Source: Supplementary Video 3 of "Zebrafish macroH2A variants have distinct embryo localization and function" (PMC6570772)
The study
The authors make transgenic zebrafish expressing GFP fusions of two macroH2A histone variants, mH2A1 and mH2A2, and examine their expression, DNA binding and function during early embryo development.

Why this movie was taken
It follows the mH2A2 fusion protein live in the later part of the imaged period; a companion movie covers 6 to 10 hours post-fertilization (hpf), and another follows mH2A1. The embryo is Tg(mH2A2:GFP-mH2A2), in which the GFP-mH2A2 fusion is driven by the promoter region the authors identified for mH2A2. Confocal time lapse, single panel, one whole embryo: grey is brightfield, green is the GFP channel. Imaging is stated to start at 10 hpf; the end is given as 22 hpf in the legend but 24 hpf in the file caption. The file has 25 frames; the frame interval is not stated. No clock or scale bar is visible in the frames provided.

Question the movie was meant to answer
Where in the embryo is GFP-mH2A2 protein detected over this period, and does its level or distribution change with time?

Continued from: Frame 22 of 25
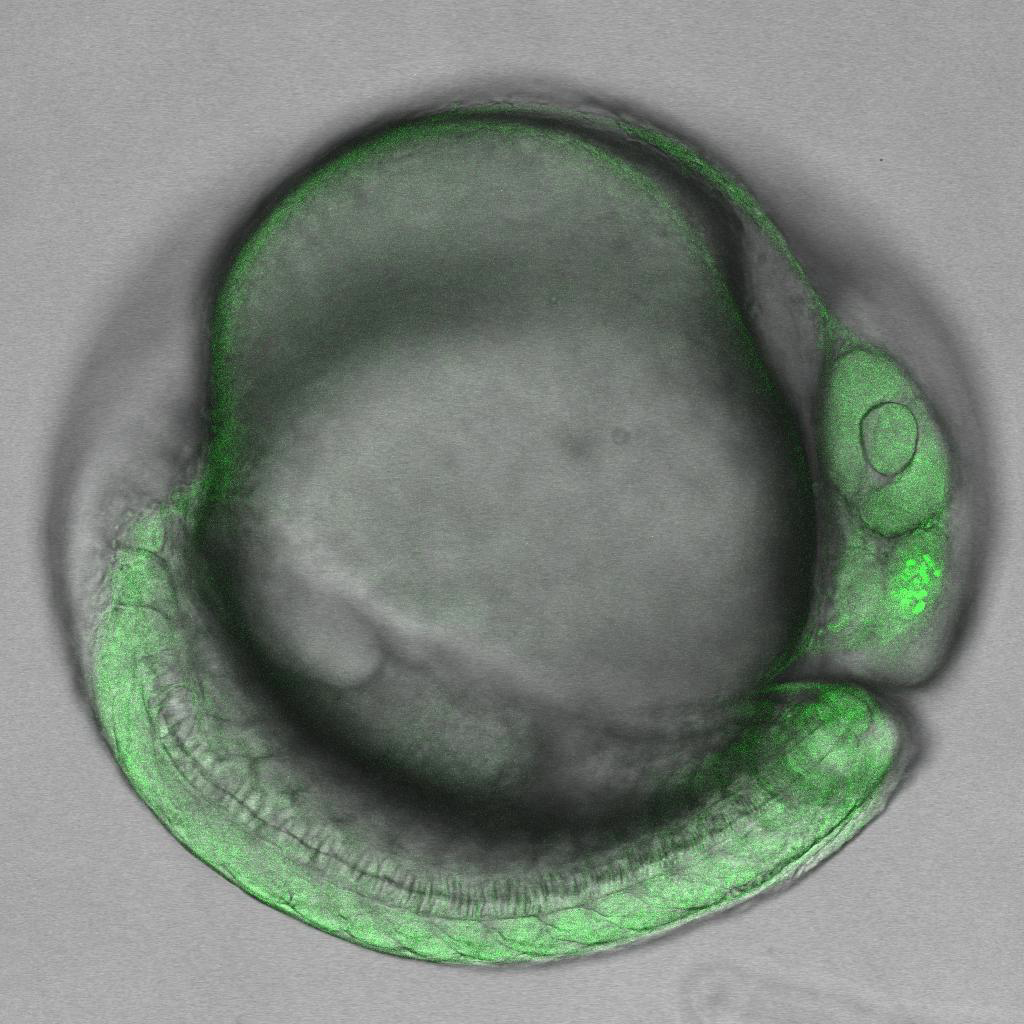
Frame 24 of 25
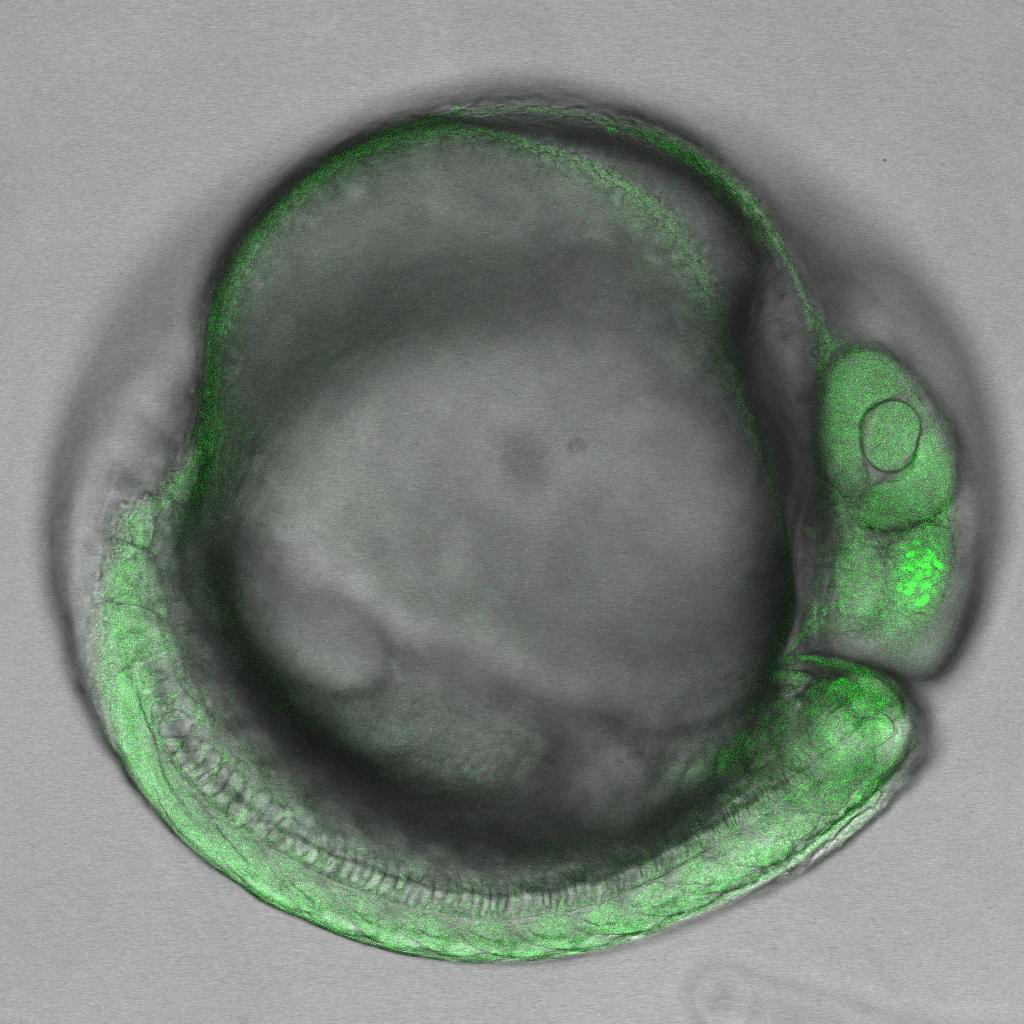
The embryo is rounding out its tail bud and swinging it farther past the yolk, toward the head. A fold opens beneath the tail and sharpens over both steps, so the tail is probably still separating from the yolk while its surface epithelium bends around the join. The pale, ridged margin along the dorsal tail may be the early median fin fold, though out-of-focus epidermis would look similar. Behind the eye, the yolk surface itself now bends inward where the space beneath the epidermis has opened, possibly to accommodate the pericardial region.

The scalloped mid-trunk somites blur while a smooth interface beside the headward notochord lengthens; another small roll or focal shift explains this better than lost boundaries. Headward notochord outlines look rounder and coarser than the narrow tailward stripes, which modestly strengthens the vacuolation reading, since vacuolation normally advances from the anterior (PMC8327291). The lens completes its circular outline, with a small wedge at its lower end that could be choroid fissure or a lens–retina gap.

GFP-mH2A2 remains broad and level in the head, while the haze over the yolk fades to less than half. Brighter patches appear on the tail's underside, probably tissue entering focus. The forehead cluster persists, favouring a stable high-signal population over transient mitosis.

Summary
The zebrafish embryo builds its body from head to tail: presomitic mesoderm divides into somites, chordamesoderm forms the notochord, and the eye takes shape at the front. GFP-mH2A2 reports where promoter activity and protein stability leave detectable histone.

At frame 1 (stated 10 hpf), somites are already visible and the tail bud is raised. The companion movie labelled 6 to 10 hpf ends at this same stage, so filming more likely starts near 12 somites, about 15 hpf (PMC5561127). About eight new somite boundaries appear between frames 5 and 16; at the usual half hour each, that suggests roughly 20 minutes per frame, or longer if the embryo was cool. By frame 7 the tail bud is lifting off the yolk and has reached the head. By frame 13 the notochord shows stacked, flattened cells and a line has appeared in the eye. Between frames 16 and 24 (perhaps 20 to 24 hpf), the lens outline goes from twice as long as wide to nearly circular, a space widens between yolk and epidermis behind the eye, the tail base folds free, and headward notochord cells look rounder, perhaps vacuolating. Rolling and focal shifts explain some apparent changes. The last frame of the file is blank.

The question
The movie answers partly. GFP-mH2A2 is broadly detected from frame 1, in posterior trunk and tail and in a head patch that becomes the eye; then in both segmented and unsegmented mesoderm, and in lens and optic cup at similar levels (frames 16 to 24). Notochord appears weaker (frames 10 to 24).

The broad pattern persists. Trunk and head patch brighten by roughly 10 to 35% over the first eight frames as they come into focus, then stay roughly level, with the trunk dimmer after frame 21. The clearest local change is a bright cluster in front of the eye: absent as resolved spots at frame 10, a few units by frame 13, about ten by frames 18 to 20, brighter as it grows, then steady. One section, a moving embryo, no unlabelled control and mostly unresolved nuclei prevent firm conclusions about level, absence or chromatin binding.

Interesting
First, the forehead cluster gains units and signal while the eye beside it stays level, and lasts at least 11 frames. Olfactory placodes normally coalesce into rounded clusters between about 15 and 21 hpf (PMC5561127), which fits the place and approximate time, so placode cells with high or stable GFP-mH2A2 are a good candidate; dying cells or tissue entering focus remain possible. Growth and persistence are clear; identity is uncertain. Olfactory-placode markers, a death stain and a nuclear dye in several embryos would separate these.

Second, notochord signal falls from nearly nine-tenths of the tissue dorsal to it (frame 10) to about two-fifths (frame 24) as it becomes striped. Its cells might express less fusion or dilute it as they enlarge. However, tissue on its yolk side is dimmer still, so depth or shading by the yolk could mimic this. Confidence is low to moderate; nuclear GFP normalised to a ubiquitous nuclear marker in z-stacks would test it.

Third, the tail tip meets the head by about frames 7 to 8, hardly advances between frames 13 and 20, then swings onward between frames 20 and 24. Crowding against the head, mounting or confinement could restrain it, or the fusion could affect elongation; tail curvature and headward sliding of the trunk also hide growth. The pause is fairly clear, its cause is not. Compare unmounted transgenic embryos and mounted non-transgenic siblings, measuring axis length and somite number.

